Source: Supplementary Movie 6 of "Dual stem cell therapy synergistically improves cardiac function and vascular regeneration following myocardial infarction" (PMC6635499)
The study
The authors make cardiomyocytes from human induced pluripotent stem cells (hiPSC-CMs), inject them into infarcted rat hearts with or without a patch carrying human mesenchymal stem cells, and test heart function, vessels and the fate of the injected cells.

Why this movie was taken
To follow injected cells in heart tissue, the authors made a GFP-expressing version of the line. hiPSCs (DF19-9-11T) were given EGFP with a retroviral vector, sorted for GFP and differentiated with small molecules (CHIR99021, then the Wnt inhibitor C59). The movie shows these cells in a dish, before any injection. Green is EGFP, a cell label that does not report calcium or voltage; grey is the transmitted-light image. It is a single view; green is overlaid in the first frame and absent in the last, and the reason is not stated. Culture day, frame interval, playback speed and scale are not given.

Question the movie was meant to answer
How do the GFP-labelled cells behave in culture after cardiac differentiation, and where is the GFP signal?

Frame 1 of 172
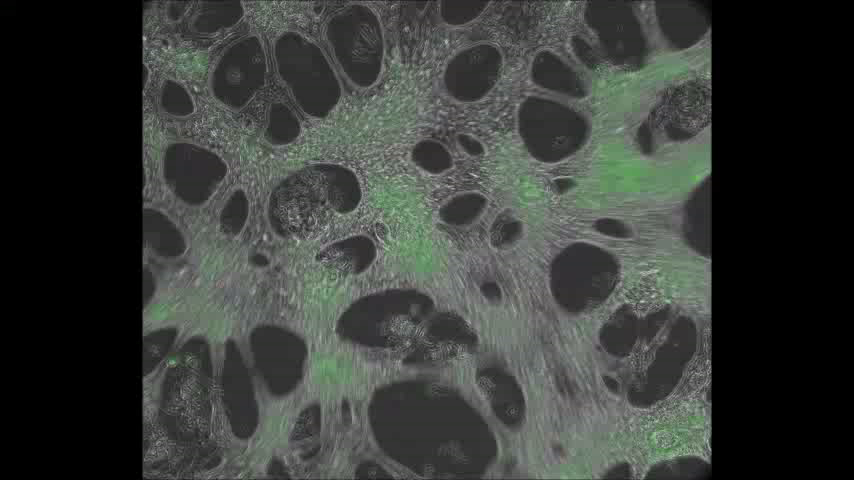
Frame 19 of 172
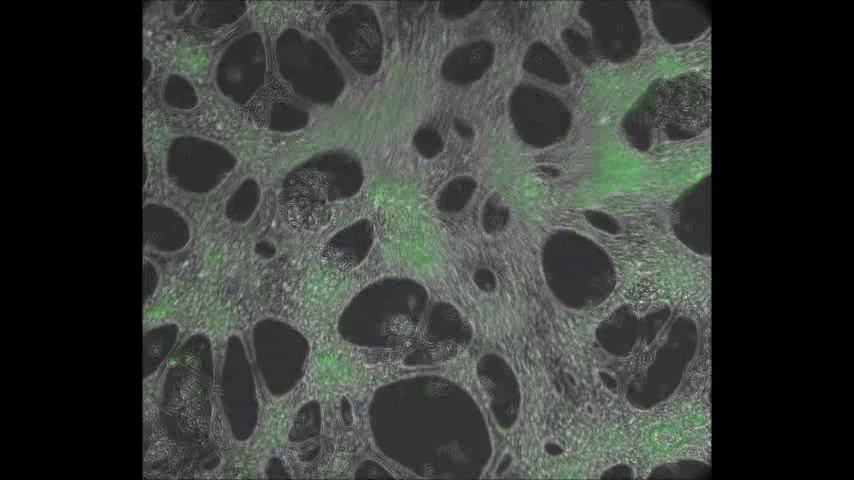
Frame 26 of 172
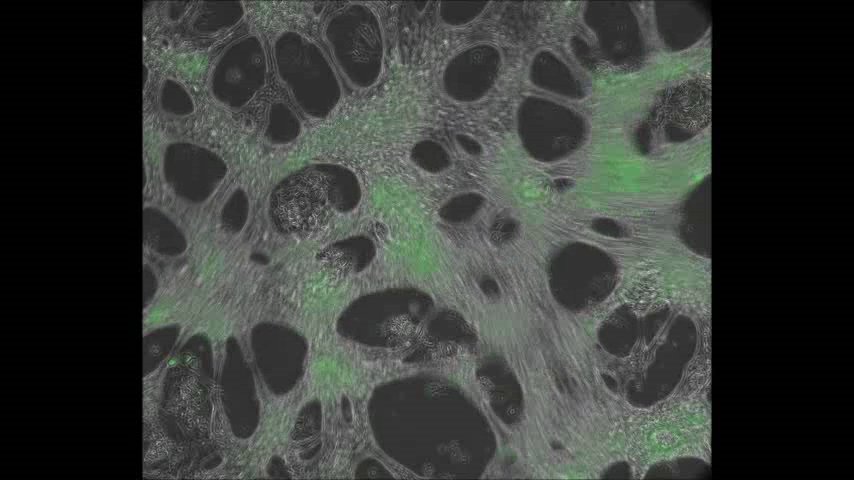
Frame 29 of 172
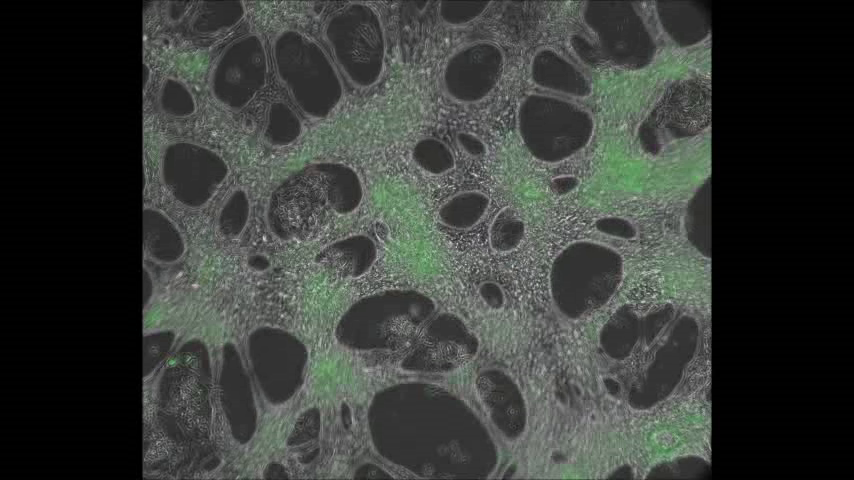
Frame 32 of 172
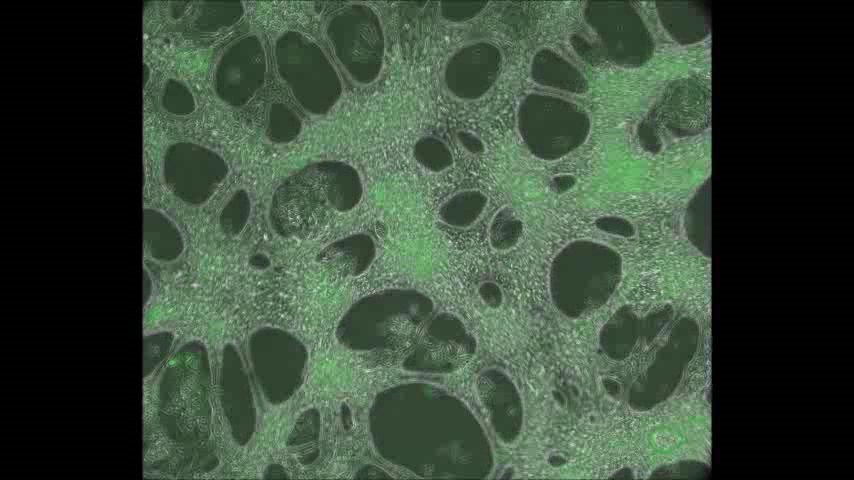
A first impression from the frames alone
An EGFP-associated granular cluster stays fixed while the beating sheet slides past it. Seen: the patch keeps its place and granular texture in contracted images (frames 46, 73, 97, 121, 145, 169) while surrounding tissue streaks and the slit slides to it. While EGFP is shown, a compact, partly ring-like EGFP island lies at the same place. Inference: it may be a labelled, non-contracting cluster attached to the dish beneath or beside the contractile layer, such as residual progenitors, non-myocytes or a dense colony remnant. This matters because such cells could be carried into an injected dose. Because the EGFP overlay barely moves anywhere, coincidence alone does not prove that the cluster is labelled.

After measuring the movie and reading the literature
One cell patch stays put beneath beating sheet
In one movie, one small round grainy patch, probably cells fixed to the dish, stays within about a pixel of its place while the beating heart-cell sheet around it slides roughly 17 pixels past, but whether the patch carries the green label cannot be told.

The cardiomyocytes in this dish form a beating net with many holes. Near its right-hand EGFP-rich band is a round, granular patch about 36 pixels across. The first reader said that it stays put while the sheet slides past. For this one patch, in this one movie, the pixels agree. In 64 of 65 distinct images it matches best within one pixel of its place, while the same tracking follows the adjacent slit over 15-20 pixels. The match is good in contracted images and modest in relaxed ones (about 0.5), where sharp sheet texture covers it, and a shift of about one pixel recurs.

The patch is not a still point in the sheet: all seven neighbouring windows tested move up and left by 11-21 pixels. Between contracted phases the patch keeps its fine texture (0.66-0.70), and the ring around it does not (0.05-0.13). Two layers therefore share the spot. Similar fixed granular material lies in open holes, but through intact sheet this patch is by far the largest clear case. I infer cells or remnants stuck to the dish under a loosened sheet. Debris, or a mark on the dish, is not excluded.

The label is unresolved. The patch is greener than the ring around it (61.9 against 36.8), but about 5% of tissue windows are equally green, and the site was picked after looking. Only 3 of 21 fixed tissue regions are in the greenest quarter, and fixed texture and green are unrelated across the moving sheet. A stricter count, 4 of 8, leans the other way but is too small. Green motion cannot decide it: on moving sheet 59 of 106 green windows stay still and 5 follow, and the control shift was recovered in only 60.

Progenitor, non-muscle or non-beating identity, life, layer order and carry-over into an injected dose are all untested; they need a z-stack during beating and staining.

The paper presents the movie only as contraction of labelled cells. Supplementary Fig. 9D, repeated in the peer-review file, shows a holed sheet with patchy GFP as stills, without comment. Its 98.72% troponin T figure is for day 15; the day of this movie is not given, so there is no contradiction. No other movie opened could test repetition.

The general phenomenon is known: net-shaped stem-cell cardiomyocytes contract hard enough to detach, leaving a few attached (PMC5940117). What is left as new is one measured example.

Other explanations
1. Debris or a dead remnant on the dish: about 12%. For: immobile, granular, similar material in holes. Against: locally greener, weakly. Not excluded.
2. Mark on dish or optics: about 4%. For: near-exact immobility. Against: rounded cell-like granules. The stage never moves, so untested.
3. Unrefreshed compression blocks: about 2%. For: codec blocks visible, chroma coarse. Against: round outline across several blocks, texture kept through all beats, neighbours refresh.
4. Still point of the contracting sheet: about 2%. Against: 7 of 7 neighbour windows move the same way.
5. For the label only, green of the sheet overlapping the patch by chance: about 50%. For: of 106 green windows on moving sheet, 59 stay within 2 px of zero and 5 shift by more than half the sheet motion. But the imposed-shift control was recovered in only 60 of 106, so the test is weak; about 5% of tissue windows are as green, and the site was chosen after looking. Against: patch/ring green 23.8/8.5, 41.8/28.1 and 61.9/36.8.

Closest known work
Nearest: PMC5940117 (opened by passages): net-shaped cardiomyocytes contract so strongly that most detach and a few stay attached, motion up to 120 um. Same: a strongly moving net over attached remnants. Left as new: only a tracked example of one fixed patch, with an unresolved label.
PMC9299844 (opened by passages): uneven adhesion to rigid substrates makes hiPSC-CM monolayer motion uneven; differs, as no fixed patch under a sliding layer in the passages read.
PMC6374479 (opened by passages): residual undifferentiated cells detected by TRA1-60 and LIN28; same concern, no motion imaging in the passages read.
PMC8319125 (abstract only): label-free prediction of differentiation efficiency; not cluster motion.

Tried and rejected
Pivot of contraction: rejected. Stale compression blocks: unlikely. Rule that fixed texture is green: not found (rho -0.06, torus p 0.75; 3 of 21 regions); a stricter count gave 4 of 8, inconclusive. Assigning green to a layer by its motion: fails, 59 of 106 green windows still, 5 following, control recovered in 60. My first draft said no green structure follows the sheet: that rested on few moving sites, and is replaced by these counts. Alignment of green with a beat phase: no clear preference (0.57-0.66 in frames 50-74). Physical size: no scale bar.

